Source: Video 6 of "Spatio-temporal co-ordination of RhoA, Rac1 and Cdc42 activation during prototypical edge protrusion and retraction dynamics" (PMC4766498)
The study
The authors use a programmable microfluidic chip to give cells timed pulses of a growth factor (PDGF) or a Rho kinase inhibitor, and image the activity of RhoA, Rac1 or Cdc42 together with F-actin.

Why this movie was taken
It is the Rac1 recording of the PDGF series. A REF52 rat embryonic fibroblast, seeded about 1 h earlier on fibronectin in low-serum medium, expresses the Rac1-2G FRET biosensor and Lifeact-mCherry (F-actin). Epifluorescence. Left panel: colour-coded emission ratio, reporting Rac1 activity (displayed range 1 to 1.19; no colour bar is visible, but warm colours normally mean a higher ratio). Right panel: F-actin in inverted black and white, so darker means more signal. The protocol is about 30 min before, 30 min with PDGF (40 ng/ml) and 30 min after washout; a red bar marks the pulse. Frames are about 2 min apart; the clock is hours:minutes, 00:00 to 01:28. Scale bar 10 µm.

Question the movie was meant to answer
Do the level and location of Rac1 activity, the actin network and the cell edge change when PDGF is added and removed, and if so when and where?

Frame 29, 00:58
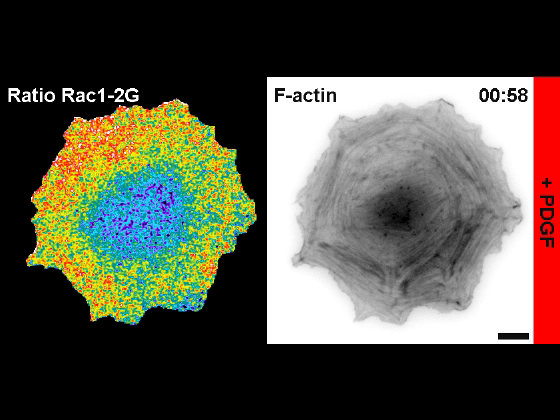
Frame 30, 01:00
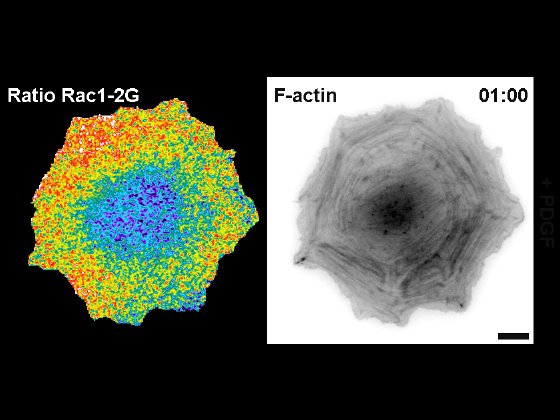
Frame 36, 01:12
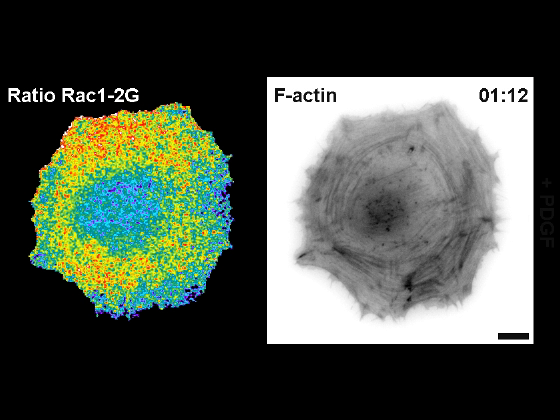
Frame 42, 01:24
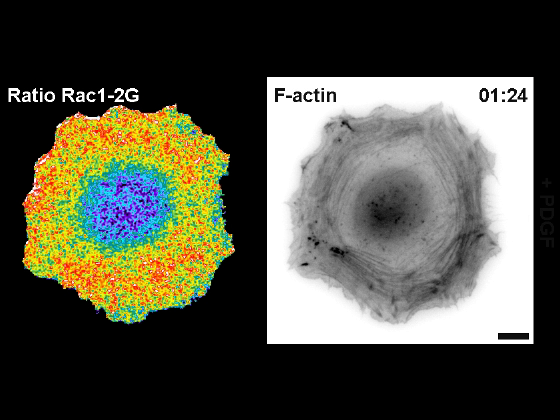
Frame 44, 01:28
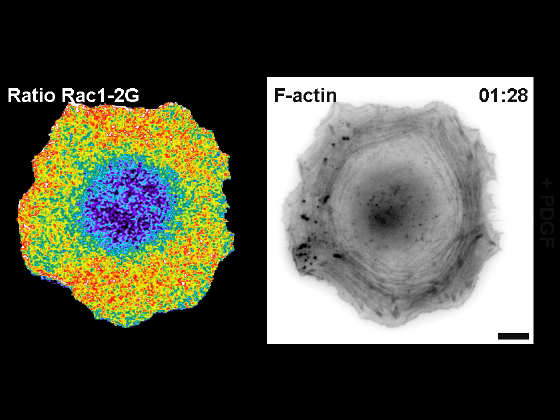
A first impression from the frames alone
A cluster of round F-actin puncta forms during ligand-free re-spreading, in a zone where Rac1 slips. Seen: dense clumps appear from 01:20-01:22, and by 01:28 there are many separate round puncta in the lamella on one side only. In the last frame the zone behind that edge has lower Rac1 than the rim and the neighbouring periphery, so puncta and dip roughly overlap. Known: fibroblasts can form podosomes or rosettes after growth factor or Src signalling, and PDGF also drives macropinocytosis and endocytic actin. Inference: a delayed podosome-like or endocytic programme could begin where Rac1 is locally inactivated. The late timing and one-sided site are not explained by the pulse.

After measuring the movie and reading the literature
Late actin clumps on one cell side
In one cell, about 20 minutes after the growth factor is washed away, bright actin clumps gather on one advancing side, where Rac1 activity is also somewhat lower; clumps of this general kind come and go in four of five other cells, even before any treatment, so what starts them here cannot be told.

What starts the clumps is untested: the movie has no marker, uptake image or perturbation, and frames are 2 min apart.

The clumps themselves are real in this one cell. Strong outer puncta never exceed 5 per frame up to 01:20, then reach 8, 8, 11 and 16 between 01:22 and 01:28, and 12 of the final 16 lie on the left, advancing side. About half are elongated or irregular rather than round. They start as a corner clump and a separate upper-left clump that breaks up. Sharpness rises somewhat over these frames, partly because of the clumps, but a focus change would not favour one side.

The Rac1 part is mixed. Against the depth-matched rest of the cell, the zone holding the final puncta was slightly high when clumps began (+0.06, +0.03 at frames 40-41) and then low (-0.03, -0.08, -0.09 at frames 42-44). This speaks against a Rac1-poor zone coming first. But three results limit that reading. At the puncta themselves Rac1 is already lower than just around them at frames 40-41 (-0.10, -0.08; pooled -0.037, beyond 0 of 100 random placements). Compared only with the top of the cell, the zone was equally low at frames 35-37. And the zone was chosen from the final puncta. So the overlap of puncta and lower Rac1 is supported, while order and cause are not settled. Clumps during PDGF show no steady dip, and the lowest-Rac1 rims, at the bottom, made only a small clump. An optical effect cannot be excluded.

The clumps are not special to late washout. By eye, clumps of this general kind occur in 4 of 5 other movies, before the pulse in all 4 (S1, S5, S7, S9), and after washout in 3 of 4 other PDGF movies. The strict detector does not show a post-washout rise in S5, where it misses large interior clumps. The full pattern, a late peripheral cluster on one advancing side, is seen in 0 of 5.

The paper does not mention the clumps; Fig. 4D shows this cell only to 01:16, with its kymograph on the other side. The nearest opened paper, PMC3206032, reports spontaneous ventral F-actin waves in fibroblasts; PMC3280177 shows podosome-like puncta in SM22-depleted REF52 cells. Ruffle-derived macropinosomes remain a live rival (abstracts only). What is left as new is the setting, in one cell and one episode that the movie cuts off.

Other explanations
1. Macropinosomes or collapsed ruffles behind the re-advancing edge (about 22%; may overlap the class above). For: first clumps sit near the rim at corners, then dots lie further in; PDGF-phase corner clumps look alike. Against: no clear ring lumens at this resolution; no uptake image, although 10 kDa dextran was co-imaged as a pulse marker.
2. Podosome-like structures started by local Rac1 inactivation, the first reader's idea (about 10%). For: dot size; Rac1 lowest at the puncta when they first appear; SM22-depleted REF52 cells show podosome-like puncta. Against: the zone as a whole was not below the depth-matched rest at onset; rims with much lower Rac1 at the bottom (about 0.25-0.28, frames 36-38) made only a small clump in frames 35-36; clumps during PDGF show no steady dip; clumps scatter.
3. Adhesions, fibre ends or focus (about 5%). Some low-threshold spots stay in place and are probably adhesions, and sharpness drifts up, but the strong clumps are new and one-sided.
4. The Rac1 dip at puncta as an optical, thickness or bleedthrough effect: not excluded, because only the colour-coded ratio is available. This concerns the dip, not the clumps.

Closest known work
Nearest, opened: PMC3206032, adhesive ventral F-actin waves as spots and wavefronts in U2OS, B16-F10 and, infrequently, primary mouse fibroblasts. Same: spontaneous, minute-scale actin spots in fibroblasts, area >1.5 um2 by their definition, integrin-wave lifetime about 7 min. Differs: TIRF and markers, no growth factor withdrawal, random sites, and active Rac1 is cited as localising to the waves, whereas here Rac1 is slightly lower.
Opened: PMC3280177, SM22-depleted REF52 cells with dense F-actin puncta and clouds reminiscent of podosomes. Same: cell line and look. Differs: knockdown, no timed pulse; only the increase in peripheral actin bands was significant.
Opened: PMC4766498, the source paper, which does not mention the clumps.
Abstracts only: PMC4370635 (EGF, Rac1/WAVE ventral rosettes); PMC8355319 and PMC4179697 (macropinosomes from ruffles); PMC11496788 (a Rac1 GAP lowers invadopodia formation).
Left as new: only the setting, a late one-sided cluster after PDGF washout with lower Rac1 nearby, in one cell.

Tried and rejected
A low-threshold blob detector mixed adhesions and fibre crossings with clumps and was replaced by a stricter one, which misses the large interior clumps of S5; repetition therefore rests on images. The first Rac1 shift-null had too few valid placements and was replaced by random placement. The Rac1 scale is an approximate colour table (median Lab distance about 6-7), so only differences are used. Clumps as a consequence specific to washout: not kept, as they occur before and during ligand. Suppression of clumps by PDGF: seen by eye in S5 only, and S7 and the main movie have clumps or puncta during PDGF, so dropped. Clumps clearly preceding Rac1 loss: narrowed, because Rac1 is already low at the puncta in frames 40-41. Not run: Rac1 at clumps in S9, and clump detection in S1 and S3.

